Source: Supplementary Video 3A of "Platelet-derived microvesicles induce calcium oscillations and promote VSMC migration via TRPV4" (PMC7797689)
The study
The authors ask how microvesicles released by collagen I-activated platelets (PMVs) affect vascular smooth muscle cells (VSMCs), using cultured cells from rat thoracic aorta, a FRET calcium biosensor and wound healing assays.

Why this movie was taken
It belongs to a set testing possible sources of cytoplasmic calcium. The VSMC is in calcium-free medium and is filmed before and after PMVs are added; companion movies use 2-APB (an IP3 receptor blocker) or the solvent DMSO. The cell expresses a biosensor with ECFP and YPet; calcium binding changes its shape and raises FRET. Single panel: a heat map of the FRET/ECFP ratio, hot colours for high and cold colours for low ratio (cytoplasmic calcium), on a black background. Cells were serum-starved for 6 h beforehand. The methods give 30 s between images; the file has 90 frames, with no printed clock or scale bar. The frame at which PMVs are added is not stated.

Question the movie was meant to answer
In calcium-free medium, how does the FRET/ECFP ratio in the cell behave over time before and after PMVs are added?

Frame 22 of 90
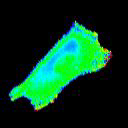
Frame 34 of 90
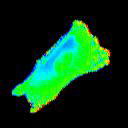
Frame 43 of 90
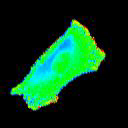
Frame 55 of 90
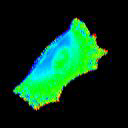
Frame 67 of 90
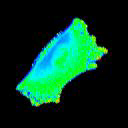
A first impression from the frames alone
Slow, wave-free rise in calcium-free medium, hidden by the file order. Seen: the outline of frame 90 runs into frame 11, and frame 80 resembles frame 10 far more than frame 79. This places frames 80-90 between 10 and 11. In that order the body ratio starts at its lowest value, climbs over about 18 images, passes the opening level near frame 11 and levels off slightly above it. No wave or step is seen. Read in file order, this hump disappears and the film seems to end with an abrupt fall. Established: without external calcium, a sustained rise must come from stores or from residual calcium. Inference: if PMVs were added at the break after frame 10, this could be a weak, slow store leak or IP3-driven release, unlike the steep step in the companion films. Recovery from a focus or background change caused by adding liquid is an equally serious explanation.

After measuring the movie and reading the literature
Shuffled calcium movie hides a dip and climb
Eleven early images sit at the end of this calcium-free movie; put back in place, they show the one filmed cell's calcium signal dipping and slowly recovering, and the film cannot tell imaging drift from a small calcium change.

The first reader made two claims: the file is out of order, and the restored order shows a slow rise that might come from calcium stores or from the disturbance of adding liquid. The first holds. The rise is there too, but its cause cannot be settled from this film.

The outline of the single cell jumps at 79-80 and 10-11 and becomes nearly continuous when frames 80-90 are put between 10 and 11. This is the shortest of 48 block arrangements, apart from its mirror image in time. Fig. 3A shows the same cell in that sequence. Assembly faults are common: three of five companion files contain exact copies of earlier frames, and the last frame of 4B matches its first (outline distance 0.014, against 0.174 from frame 89). Files 2A/2B and 3B/3C also appear swapped against their labels.

In restored order the ratio dips and then climbs over about 17 images. The dip begins at frame 8, before the break where PMVs were probably added. A further drop at the break recovers evenly across the cell within about four images. A slower climb follows, larger at the edge than in the core, and settles about 9 degrees of hue above the opening level in the core. The reader's 'no step' needs qualifying: there is an edge step at 90-11 and a one-image jump at frame 21.

I first took the edge weighting as a sign of artefact. Checked across the companion movies, it fails: the 2-APB cell's step is even more edge-weighted (4.7) and the DMSO cell's first step is 2.1. What still favours an imaging or handling cause is the early start of the dip, the change in outline area, the small net core gain, and a slow edge climb in the one cell with influx blocked. What speaks for calcium is that the nucleus and centre also rise, that the first recovery is uniform, and that the paper's mean of 19 cells creeps to about 1.03-1.05, although the text calls it steady. In airway muscle a related sensor keeps a reduced, PLC-sensitive response without external calcium (PMC11048225).

Judgement: misordering near certain; imaging or handling about 0.50; stores or residual calcium about 0.25; the rest shared between a true dip and shape change. Separate channels, timestamps and a calcium-free vehicle control are needed. The useful result is a caution about reading kinetics from these files. This one cell does not threaten the paper's claim that the large prompt response needs external calcium.

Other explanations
1. Weak store release, or entry of residual calcium (calcium-free DMEM; no EGTA found in the searched text). For: nucleus and cytosol rise together; timing follows the break; Fig. 3B mean creeps up after addition. Against: dip precedes the break; small net core gain; the blocked-influx cell also climbs at its edge. 2-APB did not significantly change the response in calcium-containing medium, which does not test calcium-free medium. About 0.25.
2. A true brief calcium fall around addition, then recovery. For: 80->84 is uniform; the 2-APB cell (3C file) also shows a one-image fall at frame 11 before its step (core hue 91->109). Against: here the fall starts at frame 8. The 3C dip may equally be a handling effect. About 0.12.
3. Shape change or rounding that alters thickness. For: area and centroid shift during the climb. Could be the cause of the drift. As a separate account, about 0.13.
4. File order is true and the cell reverts at frame 80: excluded for practical purposes by the 0.411 outline jump.

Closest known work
PMC7797689 (opened; nearest): Fig. 3B plots the same experiment as a mean of 19 cells, with the same slight creep; it shows no single-cell dip and no discussion. PMC11048225 (opened in passages): FRET calcium sensor in airway smooth muscle; PDGF response severely inhibited in calcium-free medium and reduced further by a PLC inhibitor. Same assay type; other agonist and cell, background-subtracted. PMC8418531 (opened in passages): thin-edge ratio artefacts from noise and background; other sensors. What is left as new: only the file-order error and this cell's dip, neither a biological finding.

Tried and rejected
Edge:core weighting as a test for artefact: rejected after it gave high ratios in the 2-APB, DMSO and PMV responses too. In my first draft it carried much of the argument; red saturation of edges (up to 0.90 of pixels) also compresses it. Copied frames in the main movie: none. Core texture as a focus test: no clear step, so focus change neither shown nor excluded. Fine nuclear texture: no clear step. Map of the 10->80 drop correlates negatively with the 7->8 fall (-0.65), so the two falls need not share a cause; the climb map correlates 0.55 and frame 21 -0.03. Hue to numerical ratio: not done; the colour bar has no values. Six searches found only the source paper for PMVs on smooth muscle in calcium-free medium.

